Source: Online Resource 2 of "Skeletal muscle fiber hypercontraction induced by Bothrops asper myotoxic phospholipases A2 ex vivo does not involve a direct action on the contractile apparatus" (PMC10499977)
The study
The authors test how two venom myotoxins, Mt-I (a catalytically active phospholipase A2) and Mt-II (a phospholipase A2-like protein without enzymatic activity), act on muscle. They use rabbit skinned muscle fibers, which lack membranes, and cultured myotubes, which have intact membranes.

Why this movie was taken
It belongs to the myotube experiments. Mouse C2C12 myoblasts were differentiated for 6 days on laminin-coated coverslips; pre-warmed medium with Mt-II was then added (final 40 µg/mL) on a microscope surface set at 37°C. Bright-field imaging, no fluorescent marker; grey levels are transmitted-light contrast only. Cultures were followed for 60 min; the caption places this movie at 17 min of incubation, but it is unclear whether that is its start. No clock is printed and the frame interval is not given. The scale bar reads 200 pixel; no micrometre value is given. The last frame shows only a narrow horizontal strip with black above and below, which the paper does not explain.

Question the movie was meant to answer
Does myotube morphology change during exposure to Mt-II, and if so how, where and how fast?

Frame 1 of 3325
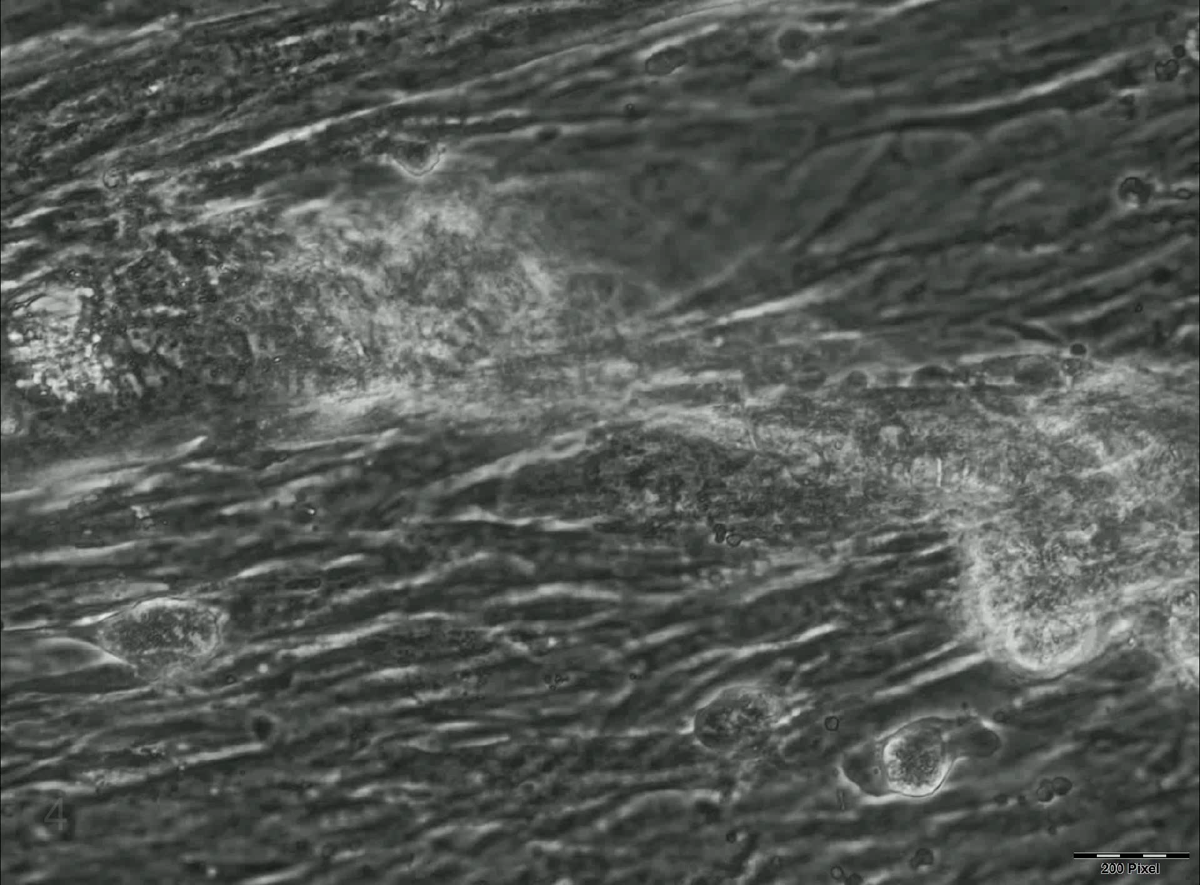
C2C12 myoblasts that have differentiated for six days fuse into myotubes, long multinucleate cells that assemble contractile filaments and grip the laminin through adhesions along their length. Here elongated cells lie side by side in a shared orientation, and across them runs a much thicker, granular structure, probably one large myotube or several bundled together, ending in a blunt, rounded lobe. The few compact, rounded cells nearby are probably poorly attached or dying cells, which such cultures often contain anyway.

An intact plasma membrane keeps cytosolic calcium very low and holds ATP and potassium inside. From other work, Mt-II-type Lys49 proteins bind this membrane and permeabilise it without hydrolysing phospholipid, so calcium floods in and can drive hypercontraction, blebbing and loss of cytoplasm. The experiment asks whether, where and how fast that damage reshapes the myotubes.

Most cells are still extended and apparently attached, with no general collapse. The thick structure's coarse granularity, and the small round profiles bulging along its upper margin, could be early injury and blebs, but also organelles, debris or overlying cells. With toxin possibly present for 17 minutes already and no pre-toxin frame, this is a reference point rather than a proven healthy state.

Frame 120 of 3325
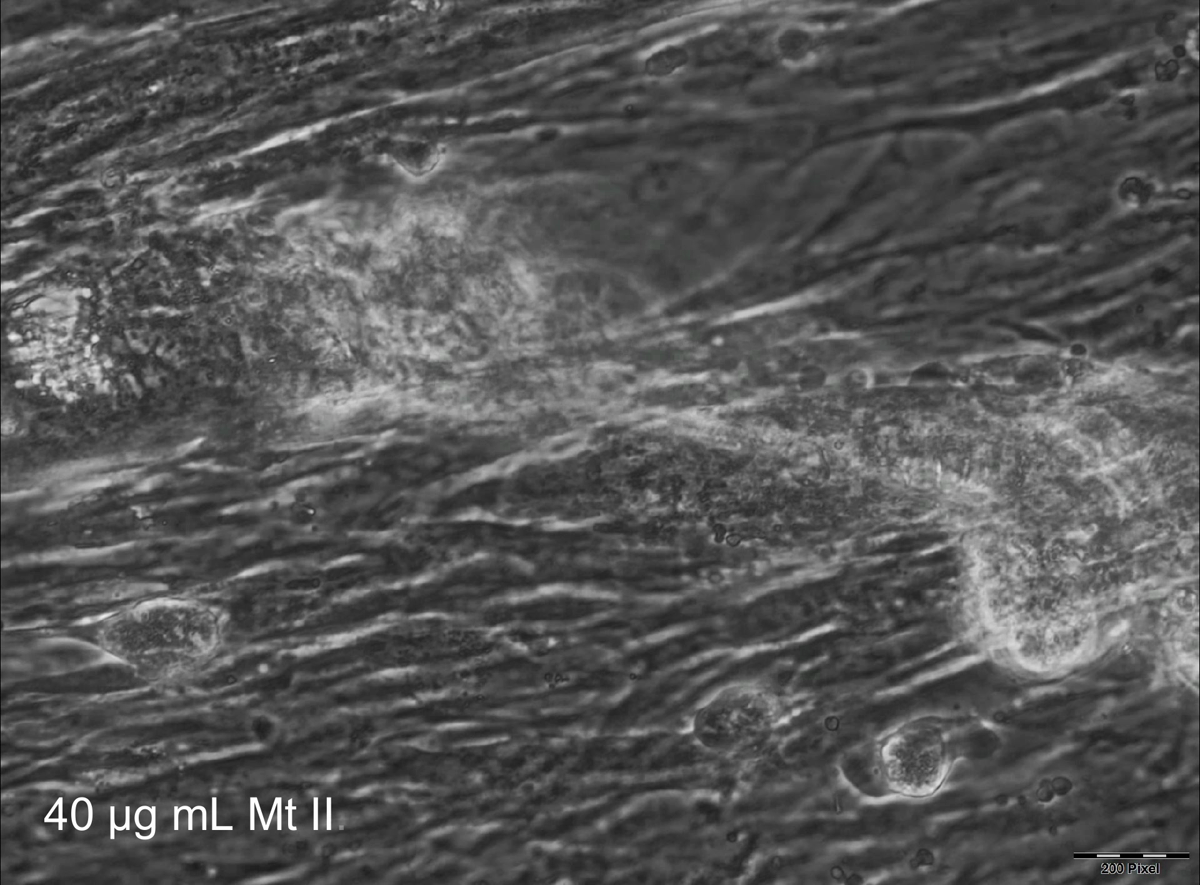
The thick, granular myotube or bundle has begun to shorten while the cells around it hold still. Its granular body, the pale outline beyond it and the part leading to the blunt lobe all slide together, at a slow and steady pace, toward the bright granule cluster, covering about a tenth of a scale bar. The cluster itself and the lobe do not move, so the material between body and cluster must be compacting, while the stretch next to the lobe is being drawn out. The neighbouring elongated cells and the compact cells stay exactly in place, so stage drift is excluded.

Probably Mt-II has permeabilised this membrane, and entering calcium is activating myofilaments that pull the body toward a stretch still gripping the laminin. Spontaneous contraction, or recoil of a tube whose adhesions are yielding, could also move material in one direction, and nothing here reports calcium. The steady creep is unlike a twitch.

The round profiles along the upper margin keep their places, and only the contrast of one of them changes clearly, so they remain bleb candidates rather than proven blebs. Any injury is still local and partial; uneven toxin binding or greater myotube maturity might explain the selectivity.

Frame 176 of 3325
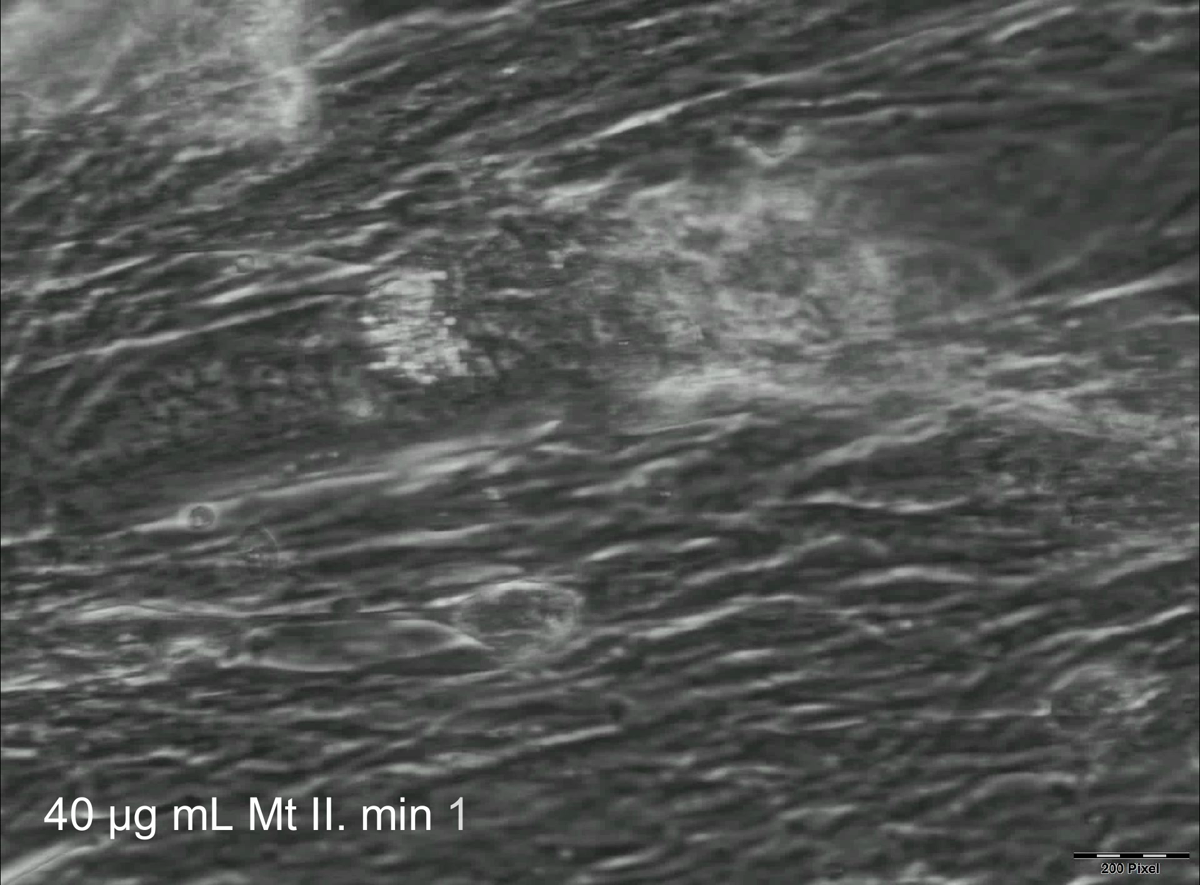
The thick granular myotube keeps creeping toward the bright granule cluster at the same slow pace, until the view slides along the culture. Over so short a time the advance is only a few hundredths of a scale bar, easily missed by eye, but the cluster, the blunt lobe and the neighbouring cells do not share it. A slow, unbroken pull fits sustained activation of myofilaments, or tension released little by little as adhesions yield, better than spontaneous twitching.

The granular body, the cluster beside it and the compact cells then shift together, so the larger displacement is a change of field, not contraction or detachment. The lobe and the round profiles along the margin have left the view without visibly growing, so their identity as blebs stays unproven. Another granular mass has entered.

The thin elongated cells remain extended and aligned, probably because their laminin adhesions still hold. The "min 1" is a title still being typed, probably toward the 17 min in the caption, so it should not be read as one minute.

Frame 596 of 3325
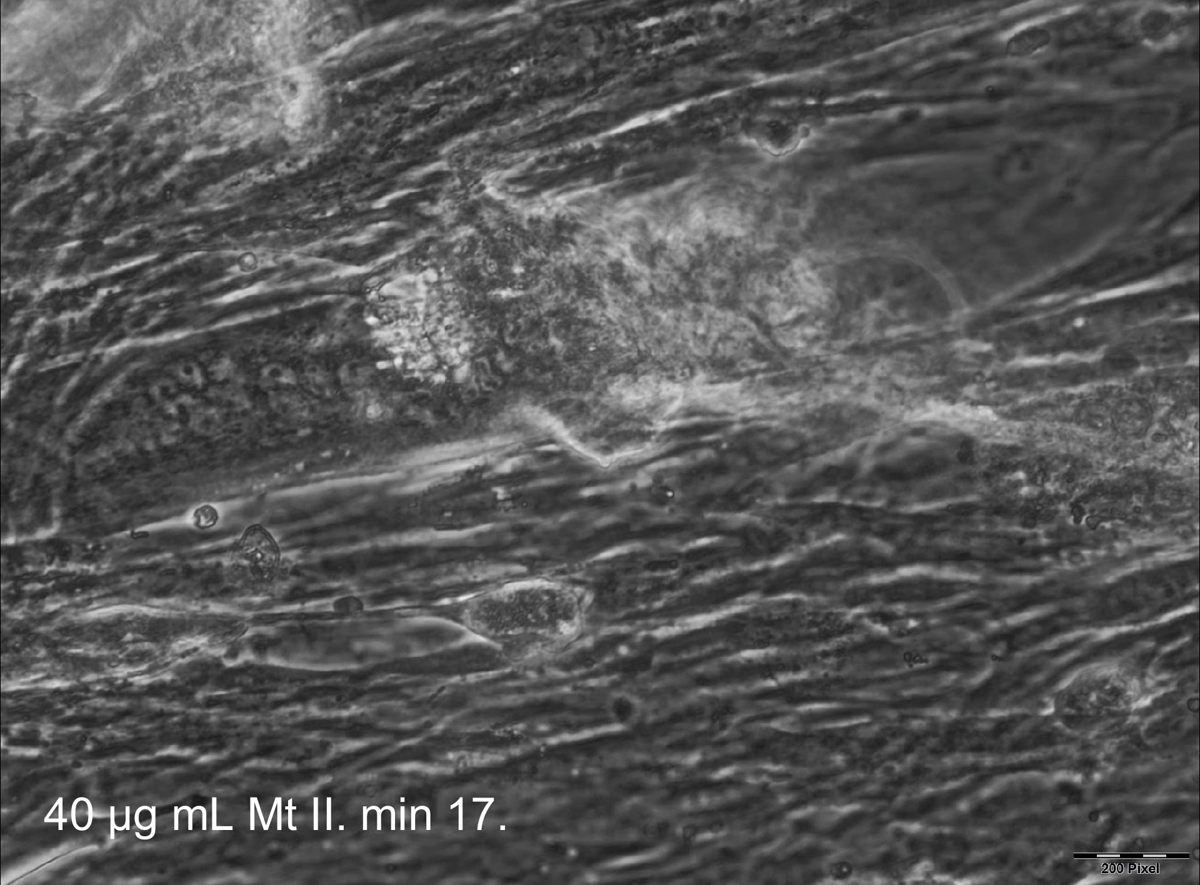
The large granular myotube, or bundle, shortens faster and faster, probably by local contraction with its surface membrane lifting away. Its granular material draws steadily back toward the bright granule cluster, by about half a scale bar at the middle and far edge, while the cluster itself barely moves. The stretch next to the cluster lags at first and joins in later, so compaction is concentrated just behind this still-anchored end. Beyond the far edge, a smooth, nearly clear dome rides along and widens. Later, bright-edged protrusions emerge on both flanks near the cluster, the lower one pushing over the neighbouring elongated cells. Those neighbours and the compact cells stay in place, so neither stage movement nor the sharper image since the title transition explains this.

Contents retreating as the sides spread fits myofilaments shortening and thickening the cell, with the dome perhaps a bleb where membrane has separated from its cortex. The flank protrusions may instead be surface buckling as the tube behind the anchor is compressed. Mt-II-induced calcium entry would explain the pull, but loss of adhesion under existing tension could look similar, and calcium is not measured. The acceleration suggests either that more contractile material is being recruited or that fewer adhesions resist. The completed title confirms minute 17.

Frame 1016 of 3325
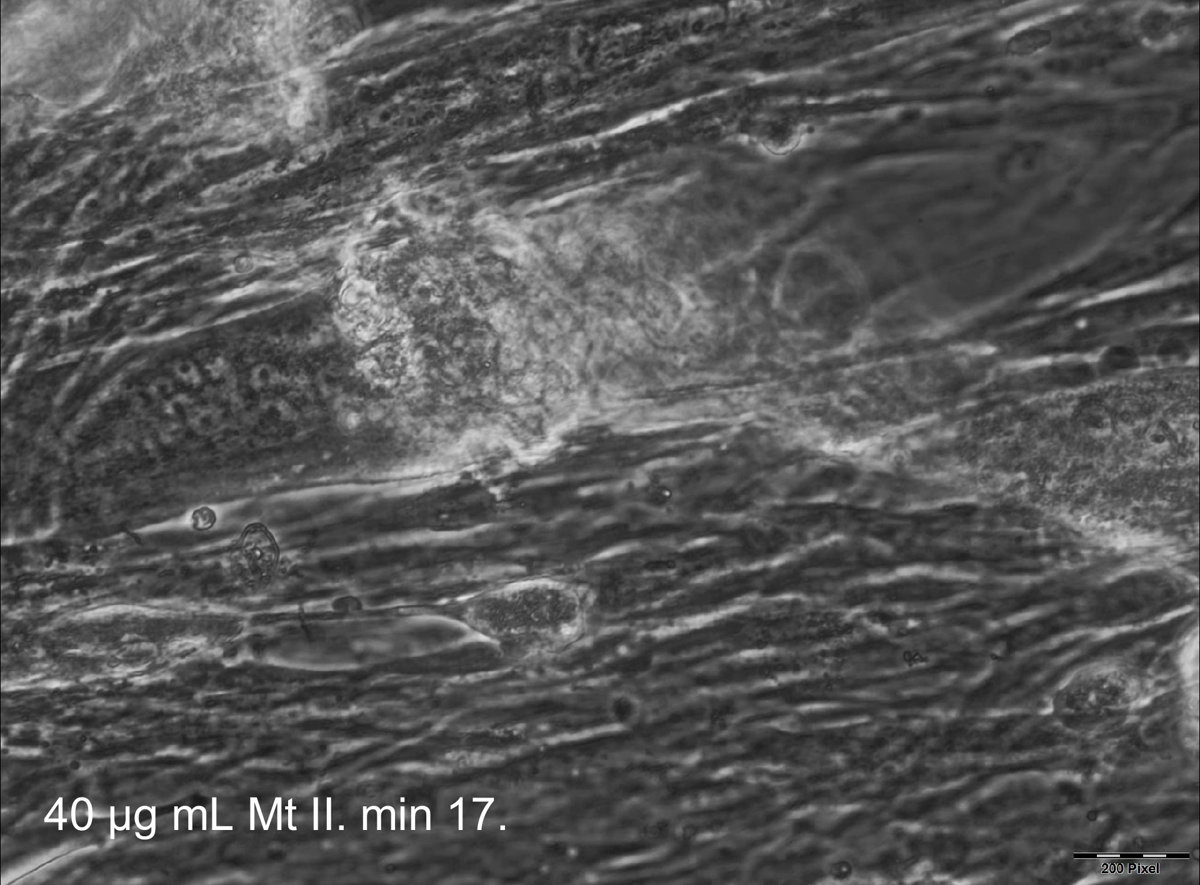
The large granular myotube, or bundle, keeps shortening and gathering into a denser clump, while its neighbours stay extended. Its far edge retreats about one scale bar toward the bright granule cluster, and the cluster, until now an anchor, begins to give way: it is carried in the same direction by a little under half a scale bar and stretches into a band across the clump's leading end. Material is therefore mostly compacting, with growing sliding of the whole clump. Aligned strands become clearer along its lower flank, and a second granular mass beyond it broadens as it extends further into the field.

Separate clumps joined by thinned material resemble the hypercontraction described in muscle exposed to snake venom myotoxins (PMC11096208), so calcium-driven myofilament shortening remains likely, though recoil of a sheet losing its laminin grip would also fit.

The clear dome shrinks to a small ring and the lower protrusion draws back, so my picture of a widening bleb and spreading flanks needs correcting: these were transient, perhaps loose membrane or folds pulled in by the retreat. No bursting is visible.

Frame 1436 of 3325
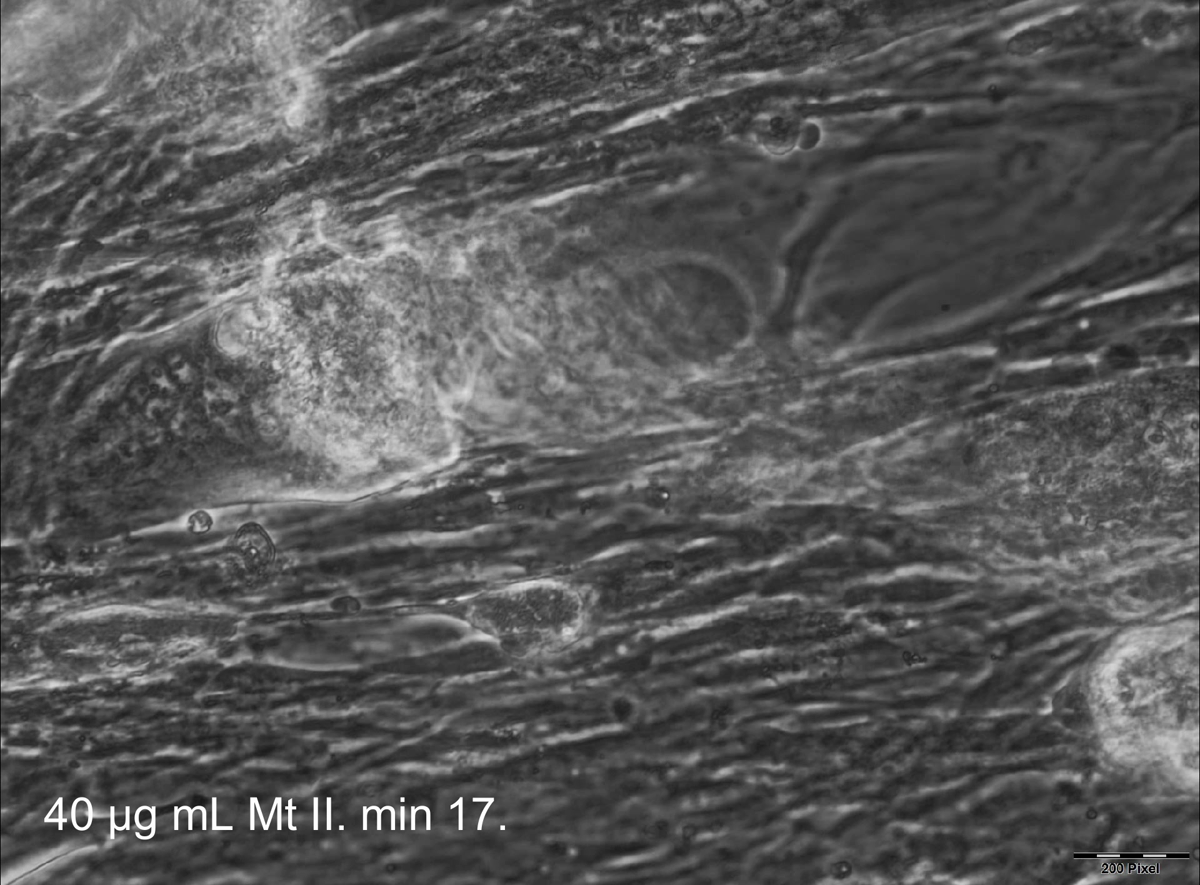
The granular clump is now mainly being hauled along the culture rather than compacting in place. Its leading granule band advances about two-thirds of a scale bar and its trailing material about one, fastest early and slower later, so sliding has overtaken the shortening I described before, although some compaction continues. The clump is probably losing its laminin grip and being pulled toward remaining anchorage by calcium-driven contraction or stored tension. Short strands at its upper flank and a fan at its lower rear corner look like last attachments under load.

A smooth round swelling appears on the leading edge, enlarges and persists, the best bleb candidate so far. Behind the clump, a clear round-ended outline trails after it, perhaps emptied membrane, and a dark seam opens beyond, either a gap or a fold.

A second mass, rounded and bright-rimmed, enters from the field's edge, crowds a compact cell and slows, suggesting that retraction is not confined to one structure. The thin neighbouring cells barely move, which rules out stage drift. Without a toxin-free control, Mt-II remains the likely rather than proven cause.

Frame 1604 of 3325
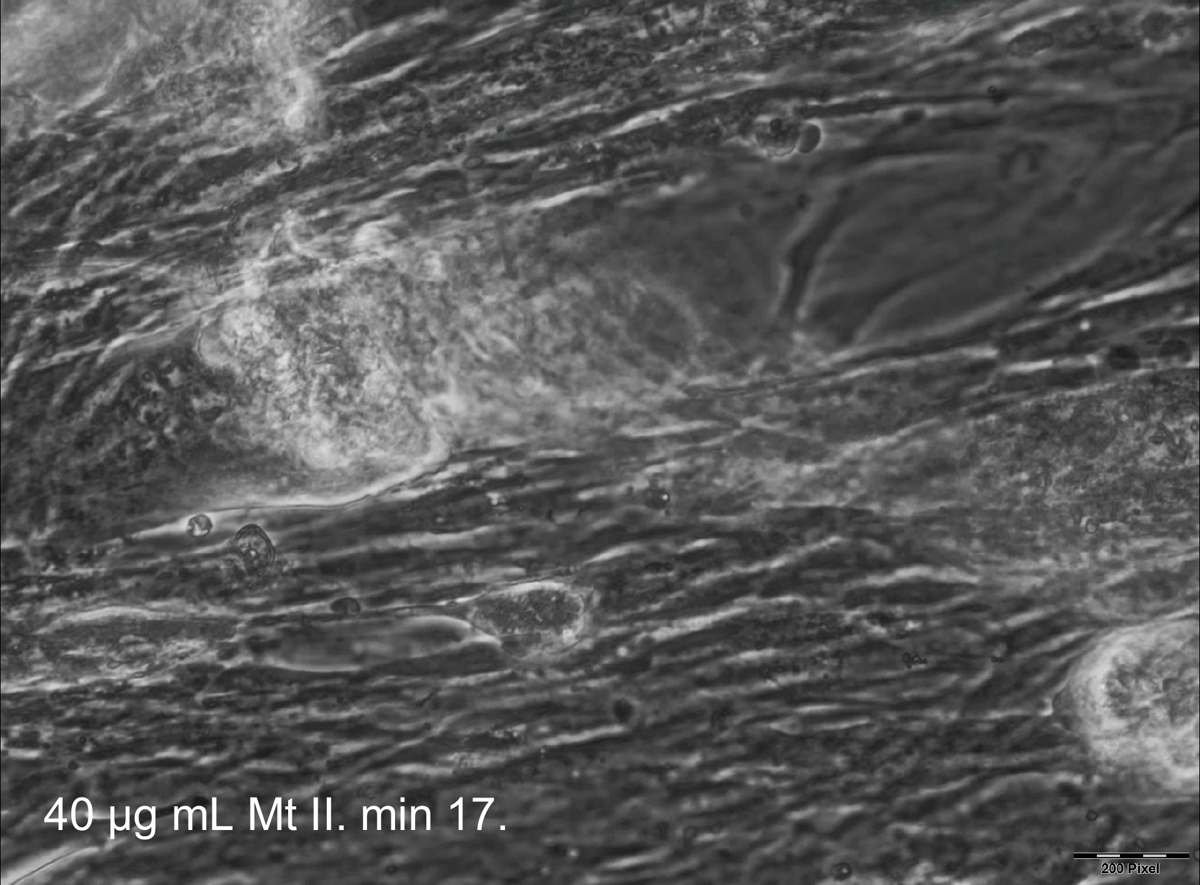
The granular clump has slowed to a creep, while the material behind it is now being reeled in faster. The clump's leading edge and lower rear corner advance only slightly, but the clear, round-ended outline behind them retreats steadily, about two to three times as far, and grows fainter. Shortening therefore dominates again in the trailing part. The outline is probably slack membrane or a thin sheet still tied to the contracting mass, drawn in by residual tension.

The fan at the rear corner blunts into a rounded edge, as if those attachments have released or slackened, and the upper flank straightens along a taut line that probably marks remaining tension. The leading swelling travels with the clump without clearly growing, so it is a stable bleb at most; no bursting is visible.

The dark seam stays nearly fixed as the outline leaves it, so it is probably not being towed. The second rounded mass keeps advancing slowly, so retraction continues at two sites while the neighbouring cells hold.

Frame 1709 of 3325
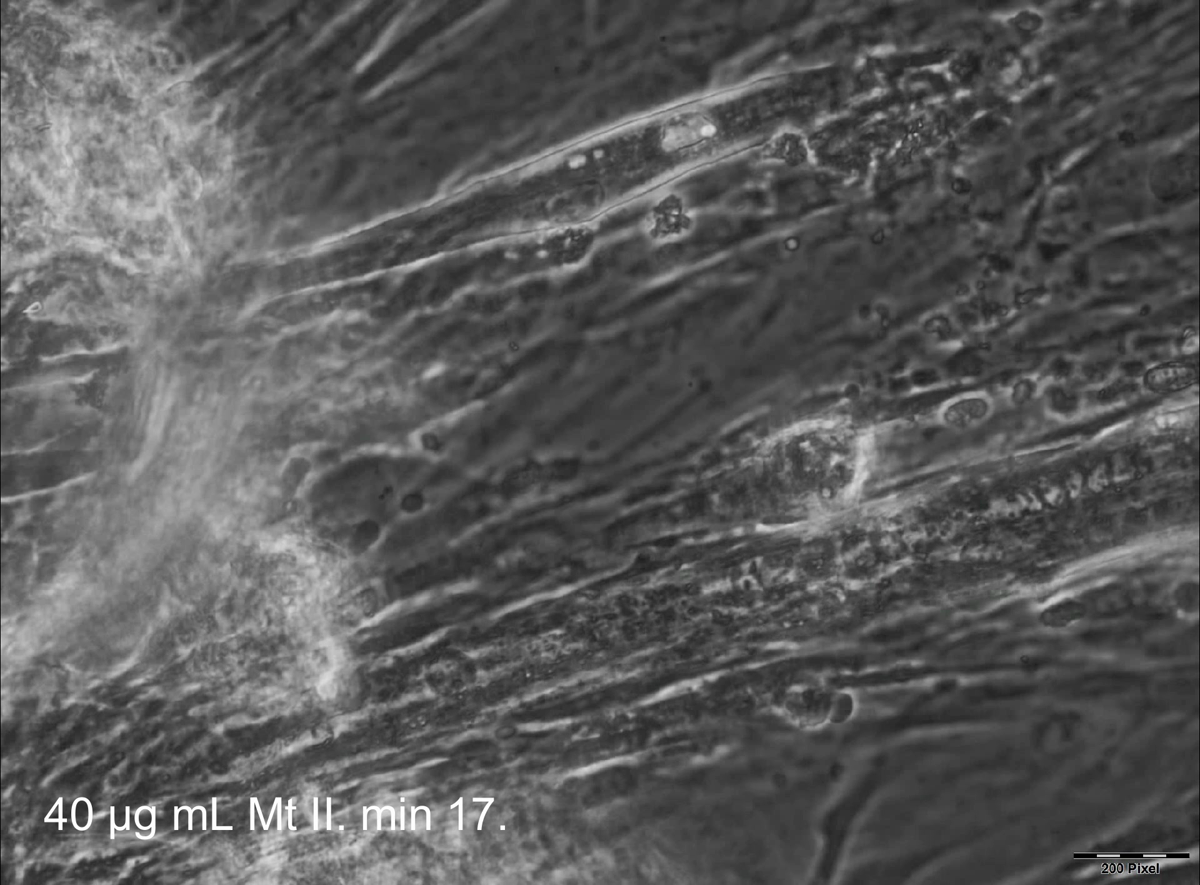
The contracting clump has nearly come to rest, while its slack tail is still being reeled in. Its leading swelling and rear corner move by only a few hundredths of a scale bar, but the clear, round-ended outline behind them keeps retreating at its earlier pace, by roughly a fifth of a scale bar, and fades. The compact clump has probably reached a balance between contractile tension and its remaining anchorage, or its myofilaments have shortened as far as they can, while looser material behind it still takes up slack.

The view then slides to a neighbouring region. The compact paired cells, the dark seam and the tip of the granular mass beside the clump all shift by the same amount, so this is a change of field, not a sudden contraction.

The granular mass seen only in part before now proves to belong to a larger structure: a waist of aligned strands links it to a second dense clump, and elongated cells run out from that waist. Probably this is a bundle of myotubes gathered into clumps with taut material between them, which would make the compaction regional. Most surrounding cells remain extended, and some contain rows of dark granules or vesicles. With no earlier view here, none of this can be timed or attributed to Mt-II.

